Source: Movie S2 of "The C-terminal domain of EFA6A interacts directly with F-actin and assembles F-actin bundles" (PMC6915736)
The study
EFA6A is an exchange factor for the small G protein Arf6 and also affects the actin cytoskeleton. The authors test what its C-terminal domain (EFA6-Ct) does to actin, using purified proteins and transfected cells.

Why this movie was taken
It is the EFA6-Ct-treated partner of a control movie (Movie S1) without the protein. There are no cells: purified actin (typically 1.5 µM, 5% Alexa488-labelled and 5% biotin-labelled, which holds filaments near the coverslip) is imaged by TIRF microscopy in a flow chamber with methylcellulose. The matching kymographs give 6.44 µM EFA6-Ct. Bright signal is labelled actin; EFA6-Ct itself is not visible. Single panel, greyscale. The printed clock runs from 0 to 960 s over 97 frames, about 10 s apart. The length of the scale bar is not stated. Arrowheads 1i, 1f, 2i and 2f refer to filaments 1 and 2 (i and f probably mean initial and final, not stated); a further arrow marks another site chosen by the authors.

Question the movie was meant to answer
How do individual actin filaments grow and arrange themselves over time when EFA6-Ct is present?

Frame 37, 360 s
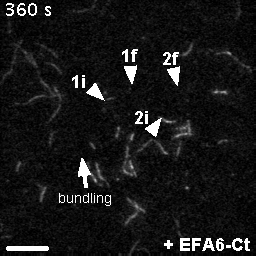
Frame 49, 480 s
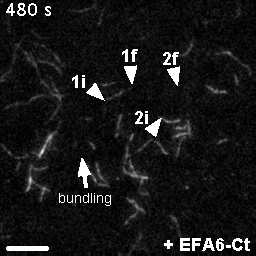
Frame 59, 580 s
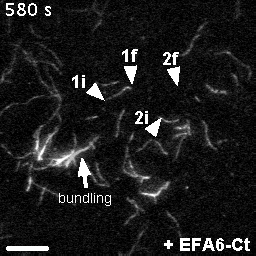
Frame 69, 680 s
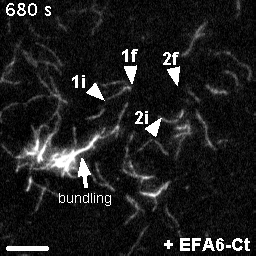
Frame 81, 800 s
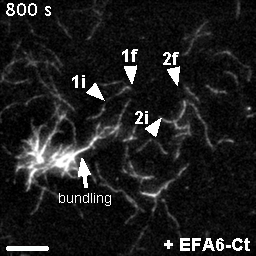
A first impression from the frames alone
The arrow bundle assembles in a burst rather than gradually. Seen: at 540 s there is one modest curved filament. By 570-580 s there is a structure more than a scale bar long with splayed ends. By 600 s its shaft is saturated and extends well past the arrow, after which it changes slowly. Marked single ends need minutes to cover such distances. Inference: elongation cannot supply this mass. The burst followed by slow change suggests autocatalytic capture, with a thicker bundle or more bound cross-linker capturing faster, or one delivery of a preformed bundle. The frames do not distinguish these.

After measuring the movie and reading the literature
Actin bundle arrives ready-made, not by gradual thickening
The one actin bundle marked in this movie lights up along its length within about 10 to 30 seconds, far faster than filaments grow, which fits already-grown actin being laid down or zipped together at the glass, and equally abrupt arrivals occur without the protein.

Actin is grown near a coverslip with EFA6-Ct, and the authors mark one site 'bundling'. Does that bundle build gradually or arrive in a burst?

Two limits come first. The solution above the thin TIRF layer and EFA6-Ct itself are not imaged, and there is one movie per condition. Cause and mechanism are therefore untested.

What is seen: in this one bundle, regional actin signal goes from 12-16k to about 124k, mostly within 560-620 s, then changes little. Background is steady, gain of far filaments varies about 5% either way, and drift is at most 0.4 px in four overlay-free boxes. Never-clipped pixels show the same burst and plateau.

Both movies carry a hidden 3-frame running mean, revealed by their noise. A sudden event therefore appears as three equal rises, which the main block shows. Corrected, the right shaft rises in about 9 s and the whole shaft in about 26 s. Five shaft segments switch on at frames 59, 59, 60, 60 and 61, and 3 of 5 gain over 70% of their final signal in one interval. A simulated moving front reproduces this; a single landing does not stagger, and growth in place over 60 s gives only 20% per interval. The front moves 10-16 px per 10 s, while two marked filament tips move less than one.

What goes against a simple picture: 2 of 5 segments are slower, the left end steps twice, the splay fills over about five frames, and the far right end keeps brightening. One small neighbour disappears and three brighten, so a minor contribution from neighbours is possible.

Best reading, about 70%: already-grown actin is laid down on, or zipped along, a surface filament. Self-accelerating capture, about 15%, is not excluded if supply ran out.

The control narrows the claim. Fast events (within 30 s) are 6 of 7 with EFA6-Ct and 5 of 6 with actin alone, and a control filament appears along its length in 2-3 frames. Abruptness is not an EFA6-Ct effect. Block gain is larger with it, but display scaling is unknown. Methylcellulose and magnesium bundle actin unaided.

The paper labels the bundle, but I found no text or plot of its timing. The nearest paper opened describes zippering and merging with fascin. What remains new is the front timing of one event, plus a caution about averaged movies. Unaveraged, unclipped imaging near 1 s with epifluorescence would decide between landing and zippering.

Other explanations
1) Autocatalytic capture: the regional gain does rise, about +6k then +20k per frame, which is for it. Against: gain falls to about +1k when the bundle is thickest and segments plateau at once; exhausted supply could mimic this. About 0.15.
2) Nucleation and growth in place: paper reports weak nucleation at high EFA6-Ct, but growth rate between pauses is unchanged (Fig 3D) and the front is over 10 times faster than tips. About 0.04.
3) Gain, focus, drift or clipping artefact: tested, too small. About 0.02. The running mean does distort timing.
4) Recruitment of neighbouring surface filaments: of 5 neighbour boxes, 3 brightened, 1 held (6.8k to 6.5k) and 1 small one was lost (1.1k to below zero). My earlier statement that neighbours were unchanged was too broad. The loss is about 2k against a gain of about 110k, so it cannot supply the mass, but a small share is possible. About 0.05.
5) Bundling by methylcellulose or Mg without EFA6-Ct: not excluded; it concerns what holds the bundle, so it is compatible with the main explanation.

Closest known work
Nearest: PMC9479110 (opened in part), TIRF of fascin bundling: filaments 'zipper' as binding propagates, a delay precedes bundling, and bundles expand by incorporating filaments or merging into branched forms. Same: zipping, merging and splayed bundles. Differs: fascin on pre-grown filaments, bulk fractions fitted. Left as new: front timing of one event with EFA6-Ct present.
PMC2443286 (opened by keyword): methylcellulose above 0.2% bundles F-actin by itself (9.5 uM). Differs: confocal and rheology.
PMC3281059 (opened by keyword): bundles form without a dedicated bundler at 1 mM Mg and 0.25% methylcellulose under TIRF. Differs: onset times, motility setting.
PMC10924227 (not opened; abstract only): tools for counting filaments and bundling.

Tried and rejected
Gain or background jump, drift (a check was weak because of overlay text; redone) and clipping: all too small. Single landing of the whole bundle: rejected, because onsets are staggered and a single step fits worse than a short ramp, rms 523 vs 261 and 1408 vs 486. In-place growth over 60 s: rejected by single-interval share. EFA6-Ct-specific abruptness: rejected, 5 of 6 control events are also within 30 s.
Not settled: counting single filaments (filament 1 near noise, others vary 2-fold or more, 8-bit clipped). Larger amount with EFA6-Ct: largest 3-frame block gain 22.7k vs 10.6k, but display scaling between movies is unknown, so this is not claimed. Gain in the control falls to 0.75 near frames 16-18, so the amplitude of its f19 event is uncertain. Threshold events in the clock corner were discarded as text. Automatic tip tracking was noisy. Exact deconvolution leaves a period-3 ripple.

